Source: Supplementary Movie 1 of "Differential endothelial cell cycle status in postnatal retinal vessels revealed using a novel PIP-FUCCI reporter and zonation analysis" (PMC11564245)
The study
The authors test PIP-FUCCI, a two-colour fluorescent cell cycle reporter previously validated in transformed cell lines, in primary human endothelial cells (HUVEC) in culture, and then in blood vessels of the postnatal mouse retina.

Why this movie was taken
It is part of the basic test of the reporter in live primary endothelial cells. HUVEC were infected with a PIP-FUCCI lentivirus encoding two nuclear-targeted proteins: mVenus-Cdt1(1-17), green, and mCherry-Geminin(1-110), red; overlap looks orange or yellow. By design, green alone reports G1/G0, red alone S phase, and both together G2. Single panel following one representative cell; other labelled cells may enter the field. Widefield imaging, 20x objective, 37 °C, one frame every 10 min; the printed clock runs from 0 to 1230 min. The caption gives the scale bar as 50 µm, but this looks large for a nucleus and the related figure uses 20 µm, so the scale is unsure.

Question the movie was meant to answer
Do the green and red signals change over time in a living primary endothelial cell, and if so, when and how abruptly?

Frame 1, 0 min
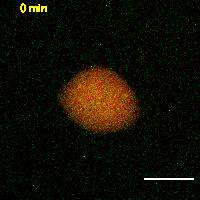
This is a single HUVEC, a primary endothelial cell from a human umbilical vein, seen only through two reporter proteins, so its neighbours and any unlabelled structures are invisible. Each protein carries a degradation signal read by a different ubiquitin ligase. From other work, Cdt1(1-17) is destroyed by CRL4-Cdt2 when it binds PCNA loaded on replicating DNA, so mVenus vanishes at S-phase onset and returns once replication ends. Geminin(1-110) is destroyed by APC/C-Cdh1, so mCherry stays low from late mitosis through G1 and builds up from about S-phase onset. The movie asks whether untransformed cells run these switches as sharply.

At the start, the cell holds both proteins: mCherry-Geminin and mVenus-Cdt1 overlap throughout one large body, with mCherry apparently the stronger. By design this means G2, and the pattern persists into early mitosis: APC/C is not yet destroying Geminin, and PCNA-coupled destruction has stopped or is weak. The labelled body covers roughly twice the area typical of interphase HUVEC nuclei in companion recordings, and it is plump and featureless. It is therefore probably a rounded mitotic cell whose envelope has opened and let both reporters fill the cytoplasm, although an unusually large G2 nucleus would look similar. One frame cannot exclude a brief overlap at G1/S; the next changes will decide.

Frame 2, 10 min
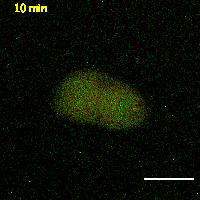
This cell is probably passing through anaphase, when the ubiquitin ligase APC/C switches on and destroys Geminin. In one 10-minute step the total mCherry-Geminin falls by nearly two thirds, while total mVenus-Cdt1 is almost unchanged and now dominates. Focus loss or spreading into a larger volume should affect both proteins, so the shifted ratio points to selective proteolysis. mVenus persistence also argues against G1/S, where it should be the one to disappear.

The labelled body has also lengthened by about a quarter along one axis, as a dividing cell does when its spindle separates the chromosomes. That supports reading the large, featureless body at the start as a mitotic cell, with both reporters spread through its cytoplasm. mVenus is now concentrated in two regions, one toward each end, with a shallow dip between them that mCherry does not share. These are probably the forming daughter nuclei, although no chromatin marker shows it and the body has no cleavage furrow yet. Two separate nuclei next would confirm division.

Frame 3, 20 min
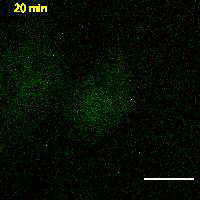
The cell has most likely finished dividing, and its two daughters are entering G1. Where one labelled body stood, there are now two dim, separate mVenus-Cdt1 bodies side by side. They are similar in brightness and in their lack of mCherry, so sisters are more likely than a neighbour that happened to match, although no cleavage furrow was caught. A companion recording of this reporter in HUVEC supports this: there a mitotic cell labelled with both proteins gives way within one 10-minute step to two adjacent bodies carrying mVenus alone.

mCherry-Geminin has dropped to near background in both, so its destruction took at most about two frames. This fits APC/C staying active through mitotic exit, with Cdh1 known from other work to sustain it into G1. mVenus survives because no PCNA is loaded on replicating DNA to trigger CRL4-Cdt2.

Each body has a brighter core within a wide, faint halo. Probably the re-forming nuclei are importing mVenus while some remains in the cytoplasm of daughters flattening back onto the dish. The followed body holds about a third of the mother's mVenus, not far below an equal half share, so spreading and possible defocus can explain most of the dimming without degradation.

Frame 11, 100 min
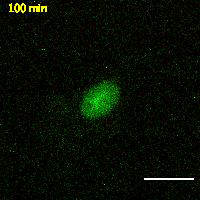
This daughter has rebuilt its nucleus and settled into G1, with mVenus-Cdt1 accumulating and mCherry-Geminin still near background. At 30 min mVenus was still a faint core in a wide halo; by 40 min it filled a compact oval and the halo had largely gone. The re-formed envelope has probably resumed import and gathered the reporter from the cytoplasm, supporting the view that the earlier dimming was dilution rather than degradation. The sister condensed its signal in the same way by 30 min and was out of view by 50 min. That near-synchrony strengthens the case for division, and the sisters are separating.

From 50 to 100 min nuclear mVenus nearly doubles while nuclear size changes little, reaching about half of the mother's total, which is one daughter's share. New synthesis without PCNA-coupled destruction probably contributes, although continued import or the cell flattening into focus could account for much of it. Geminin's continued absence fits sustained APC/C-Cdh1 activity, so nothing yet suggests S-phase entry.

The view follows this nucleus, so its own travel shows only as movement of the surroundings. A cluster of bright specks sweeps past from 30 to 80 min by nearly a nuclear length every 10 minutes. The daughter is probably migrating quickly after division, unless the specks belong to a moving neighbour.

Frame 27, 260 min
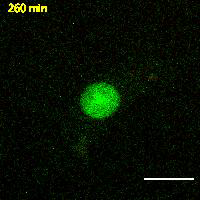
This daughter remains in G1 about four hours after division: mVenus-Cdt1 keeps accumulating while mCherry-Geminin stays near background in the nucleus. Synthesis is probably still outpacing basal turnover because no replication-loaded PCNA directs CRL4-Cdt2 to the reporter, while APC/C-Cdh1 keeps removing Geminin. G0 would look the same. A neighbour's nucleus clipped at the field edge at 190 min does carry mCherry, so Geminin can be detected here and its absence in this daughter is probably real.

The total nuclear mVenus climbs fairly steadily, by more than half between 110 and 260 min. Its brightness looks less even because the nucleus changes shape. It rises to 160 min, dips at 170-180 min as the nucleus broadens, jumps by about 40% by 210 min as nuclear area falls by nearly a fifth, then stays high to 260 min as the nucleus broadens again. The total rises by only about a fifth across that jump, so more than half of it is a narrower, thicker nucleus looking brighter in widefield. Shifting cytoskeletal forces as the cell moves or spreads probably drive the shape changes, from elongated to oval, briefly three-cornered and finally round.

Faint specks around the nucleus, some with signal in both channels, are probably cytoplasmic autofluorescence; being outside the nucleus, they are poor evidence of Geminin returning.

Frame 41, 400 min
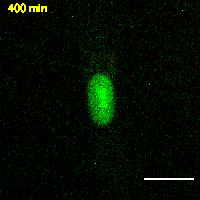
This daughter is still in G1, or G0, more than six hours after division, and its mVenus-Cdt1 has stopped clearly rising. mVenus stays strong across the nucleus and mCherry-Geminin near background, so neither switch of S-phase entry has been thrown. Synthesis and basal turnover of mVenus are probably near balance, though display saturation in the bright centre could hide a slow gain.

The one brief brightening, at 310 min, comes as the nucleus contracts to a smaller oval, and it fades by 330 min as the nucleus broadens. That supports the idea that part of the earlier 210-min jump was geometric.

From 330 min the nuclear long axis turns progressively, and by 400 min the nucleus is a narrow ellipse with about the same projected area as at 260 min. The cell is probably elongating and repolarising, with actin and microtubules turning and squeezing the nucleus. The faint, probably cytoplasmic haze now lies beyond one end of the nucleus, roughly in line with it, as expected if the cell body shares that axis.

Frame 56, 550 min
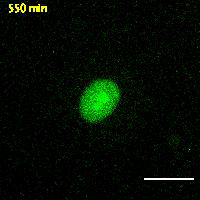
This daughter is still in G1 or G0 about nine hours after division, with neither S-phase switch thrown. mVenus-Cdt1 stays strong throughout the nucleus, so CRL4-Cdt2 is not yet destroying it at replication-loaded PCNA, and mCherry-Geminin remains near background, as expected while APC/C-Cdh1 is active. From 430 to 450 min part of a neighbour's nucleus is in view with mCherry and little or no mVenus, the S-phase pattern. Geminin is therefore detectable under these conditions, so its absence here is probably real, and neighbouring cells are cycling out of step.

The nucleus relaxes from a narrow ellipse to a broader oval, mostly by 430 min, then swings to either side before lying obliquely at 550 min. The elongation at 400 min was therefore transient, probably reflecting changing cytoskeletal squeeze rather than lasting polarisation. Projected area rises by about 15%, which could be flattening or G1 growth. Brightness holds while area grows, so total mVenus rises by roughly 15% over the interval: the reporter is still accumulating, more slowly than in the first hours of G1. Only a few percent of the nucleus is display-saturated, so this estimate is not badly limited.

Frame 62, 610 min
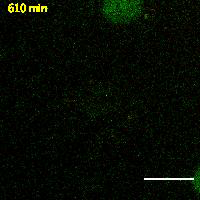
This daughter has probably just entered S phase, about 10 hours after division: CRL4-Cdt2 is now destroying mVenus-Cdt1 at PCNA loaded on newly firing replication forks. mVenus stays strong through 590 min, falls by nearly half across the whole nucleus by 600 min, and only a few percent is left at 610 min. At 600 min the nucleus keeps its size and smooth outline, so envelope rupture or dilution is unlikely. Neighbouring nuclei entering the field keep their mVenus, which argues against lost focus or illumination. Two of them were already at the field edge at 600 min while this nucleus was still visible, so neither is this cell having moved.

Nearly all of the loss takes at most about 20 minutes. Brightness was still edging up to 590 min and little of it was display-saturated, so a much earlier start is unlikely. A similarly fast loss, within 30 minutes, is described for the same reporter in primary human intestinal cells [PMC11219882]. The earlier G0 option now looks wrong; the cell was in G1.

mCherry-Geminin is not yet visible, leaving the nucleus nearly dark. Probably APC/C-Cdh1 is only now shutting off, and new Geminin must be made and its mCherry must mature. Rising mCherry here would confirm S phase.

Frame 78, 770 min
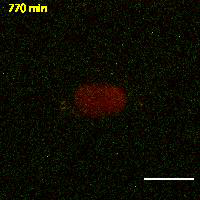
This daughter is now in S phase: mCherry-Geminin builds up in its nucleus while mVenus-Cdt1 stays at background, the pattern predicted at 610 min. mCherry begins to lift above its surroundings at about 640-650 min, fills a recognisable nucleus by 670 min and keeps brightening to 770 min. The nucleus does not shrink as it brightens, so this is net accumulation, not compaction. APC/C-Cdh1 is therefore probably off, letting newly made Geminin survive. Continued mVenus absence fits CRL4-Cdt2 still acting at replicating DNA; a passing neighbour bright in mVenus shows that the channel still works.

The two switches differ in tempo. mVenus vanished within about 20 minutes by destruction, whereas mCherry first appears some 40-50 minutes after that loss began, is clear by about 70 minutes, and then rises steadily for more than an hour, limited by synthesis, mCherry maturation and detection. mVenus loss thus marks S-phase entry more precisely. A short stretch of early S phase in which both reporters are very dim is also described in primary human intestinal cells [PMC11219882].

Another neighbour shows mCherry of similar strength from 690 min. It could be the lost sister, but its lineage cannot be traced. Between 690 and 700 min it and an mVenus-bearing neighbour shift in the same direction by similar amounts. Since the view follows this daughter, the shared part is probably its own migration.

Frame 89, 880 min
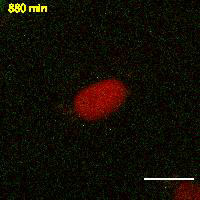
This daughter is still replicating its DNA about four and a half hours after S-phase entry. mCherry-Geminin climbs steadily in its nucleus while mVenus-Cdt1 stays at background. The rise has no clear jump or plateau and projected nuclear area changes little, so synthesis is still outpacing loss, as expected with APC/C-Cdh1 held off. From other work, endogenous Geminin accumulates under the same control and blocks Cdt1 from relicensing origins that have already fired; the reporter shows when that protection is available.

Continued mVenus absence implies that CRL4-Cdt2 still finds PCNA on replicating DNA, so there is no sign yet of G2. Bleed-through or general brightening is unlikely, because mVenus does not rise alongside mCherry.

Between 860 and 880 min the nucleus tilts and narrows slightly, probably under cytoskeletal forces. That may add a little to the final brightening, but mCherry was already rising before it. Passing neighbours at 810 and 880 min also carry mCherry without evident mVenus, so they too appear to be in S phase.

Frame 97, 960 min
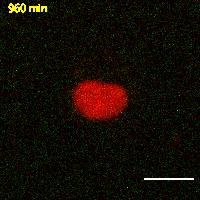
This daughter is still in S phase about six hours after entry. mCherry-Geminin keeps accumulating because APC/C-Cdh1 is still held off, and mVenus-Cdt1 shows no return, so CRL4-Cdt2 is probably still meeting PCNA on replicating DNA. The trace of signal in the mVenus channel is no more than the small share of mCherry that has leaked through throughout S phase. In other cells S phase often lasts roughly six to eight hours, with a median of 8.2 hours in primary human intestinal cells carrying this reporter [PMC11219882], so the switch to G2 may be near.

Total mCherry rises at an almost constant rate, by about half from 880 to 960 min. Its brightness climbs slowly to 920 min only because the nucleus spreads by over a tenth in area, then more visibly to 960 min while area holds. Steady net synthesis therefore explains the rise, with flattening hiding part of it at first. Over the same period the nucleus turns from oblique and one long side becomes shallowly indented by 950-960 min, probably from cytoskeletal pressure; its boundary stays intact, with no sign of mitosis.

A neighbour showing mVenus at the field edge disappears between 910 and 920 min, but whether it left the view, which follows this daughter, or entered S phase cannot be told.

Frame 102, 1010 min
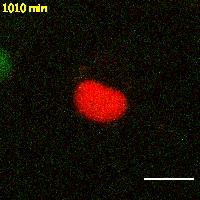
This daughter still reads as S phase nearly seven hours after entry, with mCherry-Geminin rising and at most a barely detectable trace of mVenus-Cdt1. mCherry strengthens most clearly at 980-990 min. The nuclear outline shrinks by about 5% at that point, so slight thickening adds to the step, but total mCherry keeps rising and synthesis is probably still outpacing loss with APC/C-Cdh1 held off. The signal now approaches display saturation, so a later plateau could be artificial.

A neighbour in view by 1000 min carries mVenus without evident mCherry, as in G1 or G0, so the mVenus channel still works. In this daughter the mVenus channel rises at 1000-1010 min slightly above what mCherry alone had produced earlier in S phase. That is too little to call G2, so CRL4-Cdt2 is probably still finding PCNA on replicating DNA, but a first slowing of mVenus destruction cannot be excluded.

The shallow nuclear dent persists and becomes a slanted, flattened side facing the faint two-channel haze. That haze is probably perinuclear cytoplasm, so organelles or cytoskeleton packed there may be pressing on the nucleus; the envelope appears intact.

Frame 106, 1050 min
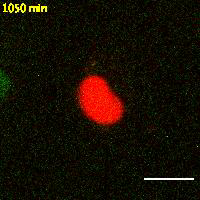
This daughter may be reaching the end of S phase about seven and a half hours after entry: mCherry-Geminin stays high, so APC/C-Cdh1 is probably still off, while mVenus-Cdt1 makes its first faint return. From about 1040 min a dim mVenus signal takes the outline of the nucleus, clearly above the small leak that mCherry gave earlier in S phase. Strong mCherry hides it when the two are seen together. CRL4-Cdt2 is probably beginning to run short of PCNA on replicating DNA, though the signal is still only a few percent of its G1 level. The small further brightening of mCherry is weak evidence for synthesis, because it is now close to display saturation.

The mechanical change is also clear. The dent deepens from 1020 min, making the nucleus kidney-shaped, and its long axis turns steadily steeper with the dent turning along with it. Cytoskeletal forces probably rotate and indent the nucleus; in other cells a centrosome and Golgi often sit in such a hollow, but neither is labelled here. The brightest cytoplasmic haze now lies beyond one nuclear end rather than in the dent, which weakens my suggestion that this material presses it in. The single smooth boundary shows no sign of mitosis.

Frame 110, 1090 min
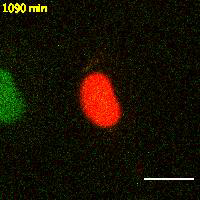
This daughter is probably finishing DNA replication and crossing into G2, about eight hours after S-phase entry. The faint mVenus-Cdt1 signal seen in its nucleus at 1040-1050 min more than triples by 1090 min, and it is spread through the interior rather than confined to scattered specks. As forks finish and PCNA unloads, CRL4-Cdt2 would lose its platform and newly made mVenus could survive; this return is slower than the loss at 600 min, as expected when it needs synthesis and maturation. Bleed-through is unlikely to explain it: mCherry leaked by only one or two percent before it saturated, and its true level would have had to multiply to give this signal. mCherry stays high, so APC/C-Cdh1 is probably still off.

The nucleus lengthens slightly and its dent becomes shallower, so the kidney shape was a reversible deformation, probably cytoskeletal. A neighbour now farther in view keeps mVenus without evident mCherry, as in G1 or G0.

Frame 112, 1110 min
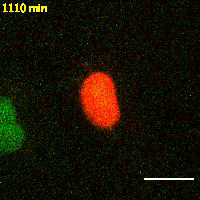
This daughter is now most likely in G2, about eight and a half hours after entering S phase. mVenus-Cdt1 keeps returning in its nucleus, doubling between 1090 and 1110 min and now unmistakable, while mCherry-Geminin stays high. CRL4-Cdt2 has probably lost most of its replication-loaded PCNA, so newly made mVenus survives, while APC/C-Cdh1 remains off and spares Geminin.

Bleed-through from saturated mCherry is very unlikely now, because the two-channel balance shifts quickly with little change in nuclear area. The neighbour's mVenus does not brighten in parallel, so a general gain in that channel is also unlikely. The return has been graded over more than an hour, unlike the loss within about 20 minutes at S-phase entry, as expected when recovery depends on synthesis and maturation.

The nuclear dent is almost gone, and the smooth, intact outline shows no sign of mitosis. The neighbour, still without evident mCherry, shifts along the field edge; because the view follows the daughter, either cell could be the one moving.

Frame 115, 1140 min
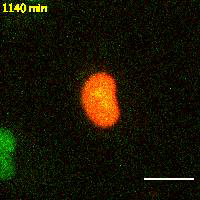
This daughter is now firmly in G2: mVenus-Cdt1 builds up in every frame from 1110 to 1140 min while mCherry-Geminin stays high. Total mVenus doubles over these 30 minutes. This steady gain strengthens the view that most replication has finished, freeing mVenus from CRL4-Cdt2. It puts S phase at about seven to eight hours, from the loss at 600 min to the first faint return near 1040 min or, at the latest, the unmistakable one by 1110 min. APC/C-Cdh1 is probably still off, although display saturation would hide small changes in mCherry.

Nuclear outline shrinks too little to explain the rise by compaction. The neighbour brightens only at 1140 min, so general gain or refocusing may add to the last step but not to the earlier ones. mVenus looks strongest in the nuclear centre, probably because the nucleus is thickest there.

The dent deepens again on one flank by 1140 min, so its near-disappearance was temporary, probably reflecting shifting cytoskeletal load. The cell has neither rounded up nor spread its reporters through the cytoplasm, so mitosis has not visibly begun.

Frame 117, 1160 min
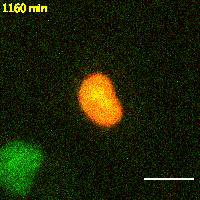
This daughter is still in G2 and continues to build up mVenus-Cdt1, with the larger gain between 1150 and 1160 min, while mCherry-Geminin stays high. With CRL4-Cdt2 deprived of replication-loaded PCNA, mVenus synthesis and maturation still outpace turnover, and APC/C-Cdh1 is probably still off. The background nearly doubles at 1160 min, so part of the last step is imaging. However, the gain persists once background is allowed for, the neighbour's mVenus rises no more than the background does, and the daughter's nuclear area barely changes, so most of the rise is probably real accumulation.

The nucleus tilts further and its flank dent sharpens, consistent with continued cytoskeletal load on an intact envelope. The cell shows no rounding or release of reporter into the cytoplasm, so mitosis has not visibly begun.

The neighbour, still without evident mCherry and so in G1 or G0, comes farther into view. Because the view follows the daughter, this could be either cell migrating. The neighbour's nucleus itself becomes tapered at one end, probably pulled or squeezed as its cell moves.

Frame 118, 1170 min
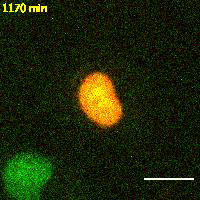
This daughter remains in G2 and keeps adding mVenus-Cdt1, as expected while CRL4-Cdt2 lacks replication-loaded PCNA. The gain since 1160 min is modest, about a tenth, but it now reaches well into both lobes of the nucleus rather than mainly the centre. mCherry-Geminin stays high, so APC/C-Cdh1 is probably still off. Nuclear area barely changes, so compaction does not explain the rise, although the neighbour's mVenus may also be marginally brighter and a little of the step could be imaging. The flank dent softens slightly, and the single sharp boundary shows no sign of mitosis.

The neighbour's nucleus shifts relative to the daughter by a fraction of its own width. The view is re-centred on the daughter throughout, so its apparent stillness says nothing about which cell moved. Either or both cells may be migrating. The neighbour still lacks evident mCherry, as in G1 or G0.

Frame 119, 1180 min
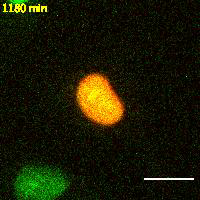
This daughter remains in G2 and still gains mVenus-Cdt1, with mCherry-Geminin high, so CRL4-Cdt2 and APC/C-Cdh1 both probably remain ineffective against their reporters. The raw brightness barely changes, but the background falls back over this step, so nuclear mVenus above background actually rises by about a tenth, much as before. The neighbour's apparent dimming matches that fall in background, so its own mVenus is unchanged. It is therefore not a sign of S-phase entry there, and a general channel gain is unlikely to explain the daughter's rise. The daughter's flank dent flattens into a nearly straight side as the nucleus tilts a little further. This is another reversible deformation, probably cytoskeletal, and the compact, sharply bounded nucleus shows no sign of mitosis.

The neighbour's nucleus shifts again relative to the daughter, now partly out of the field, and broadens. Because the view follows the daughter, the daughter's own migration may cause much of this shift. Another nucleus appears at the opposite field edge with strong mVenus and no evident mCherry, as in G1 or G0, so neighbouring cells remain out of step.

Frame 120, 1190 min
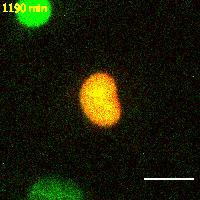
This daughter is still in G2 and still accumulating mVenus-Cdt1, which now fills more of its nuclear interior, while mCherry-Geminin stays high. CRL4-Cdt2 probably still lacks replication-loaded PCNA, and APC/C-Cdh1 is probably still off. Nuclear area and width barely change as mVenus brightens by just under a tenth, so thickening is not needed to explain the gain, and the first neighbour does not brighten with it, which argues against a uniform channel gain. The nucleus swings back toward upright, reversing its recent tilt, and its flank dent returns. Cytoskeletal load is probably fluctuating around an intact nucleus, with no sign of mitosis.

The first neighbour is farther out of view and somewhat dimmer. Its mVenus persists with a blurred edge, so defocus, flattening or clipping by the field edge fits better than the abrupt loss of S-phase entry. The newer neighbour, on the opposite side, shifts in broadly the same direction. Since the view follows the daughter, the shared part of their motion is probably the daughter migrating the other way, although stage movement would look the same. The newer neighbour's nucleus is compact, round and saturated with mVenus without evident mCherry, as in G1 or G0; greater thickness or higher lentiviral expression could explain its brightness.

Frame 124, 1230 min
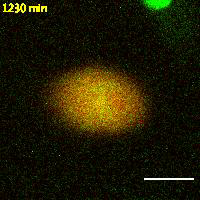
This daughter has very probably entered mitosis: its nuclear envelope broke down between 1220 and 1230 min, releasing both reporters into the cytoplasm. Through 1210 min mVenus-Cdt1 kept building up, approaching display saturation, in a sharply bounded nucleus whose dent deepened to 1220 min. Ten minutes later that outline is gone, and both proteins fill a dimmer, soft-edged body about two and a half times the nuclear area, probably the whole cell body as it rounds. General defocus is unlikely because the neighbour's nucleus keeps a fairly crisp edge. A companion recording of a G2 HUVEC shows the same sudden filling of the whole cell by both proteins, followed about 40 minutes later by two mVenus-only daughters.

mCherry-Geminin dims with mVenus rather than selectively, and neither total falls, as dilution predicts, so APC/C has probably not yet destroyed much Geminin. This suggests prometaphase or metaphase, although the chromosomes are unlabelled. The resemblance to 0 min supports reading that first cell as mitotic.

From 1190 to 1220 min neighbours on opposite sides shift together relative to this cell, by up to about a nuclear width every 10 minutes. The view follows this cell, so it was probably still migrating shortly before mitosis, unless the stage moved.

The daughter has thus gone from one mitosis to the next in about 20 hours: roughly 10 in G1, 7 to 8 in S and 2 to 3 in G2. mVenus marks S-phase entry abruptly, while both reporters reaccumulate gradually.

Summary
This HUVEC reports its cell cycle through two proteolytic switches, known from other work: CRL4-Cdt2 destroys mVenus-Cdt1 at PCNA on replicating DNA, and APC/C-Cdh1 destroys mCherry-Geminin from late mitosis through G1.

At 0 min the cell, probably mitotic, held both proteins. By 10 min it had lost nearly two thirds of its Geminin but almost no mVenus, and two mVenus-labelled daughters were apparent at 20 min. The followed daughter rebuilt its nucleus by 40-50 min and accumulated mVenus through about ten hours of G1. mVenus then collapsed between 590 and 610 min, marking probable S-phase entry. mCherry began to appear at about 640-650 min, was clear by 670 min and climbed steadily for hours, consistent with APC/C-Cdh1 being off. mVenus began returning faintly around 1040 min and was unmistakable by 1110 min, as expected when replication ends and G2 begins. Between 1220 and 1230 min both proteins spread into a larger, soft-edged body, very probably through nuclear envelope breakdown. The daughter thus ran from one mitosis to the next in about 20 hours, though no second division was seen. In primary human intestinal cells with this reporter the median cycle was 18.6 hours [PMC11219882].

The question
Yes: both reporters change over time, in the designed order, and the movie clearly answers this for one cell. Destruction is abrupt: mCherry falls to near background from 0 to 20 min, and mVenus loses all but a few percent from 590 to 610 min, both close to the 10-minute sampling limit. Reaccumulation is gradual: mCherry rises from about 640-650 min at a nearly constant rate until it nears display saturation around 1000 min, and mVenus rises from about 1040 to at least 1210 min.

The match to true phases is answered only partly. Phases are inferred from the reporter itself, without an independent DNA replication marker. S phase is about seven hours if the first faint mVenus is taken as its end, or over eight if the first obvious one is. One cell cannot show variability across primary endothelial cells. The view also follows the cell, so its migration can be judged only from how neighbours shift.

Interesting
1. The daughter is nearly dark from 610 to about 640-660 min. Early S-phase cells could therefore be missed as unlabelled, or APC/C-Cdh1 may shut off after replication starts. A similar gap of one to three 10-minute frames is reported in primary human intestinal cells [PMC11219882]. The gap is clear; its cause is not, since mCherry maturation and detection also delay signal. EdU pulses or a PCNA marker, with a faster-maturing Geminin reporter, would separate these.

2. The nucleus repeatedly rotates and dents (about 950-1220 min), then partly recovers. Cytoskeletal forces, a neighbouring organelle or the cell's own migration could cause this. The deformation is certain, its source a guess. Imaging lamin, centrosome, actin and microtubules, with acute cytoskeletal drugs, would test it.

3. The presumed mitotic cell is richer in mVenus relative to mCherry at 1230 min than at 0 min: mCherry exceeds mVenus by about 1.5-fold rather than 2.2-fold in displayed signal. G2 length, mitotic stage or early Geminin loss might differ; low confidence, because display and focus matter. Quantifying raw channels with a chromatin marker over many divisions would tell.

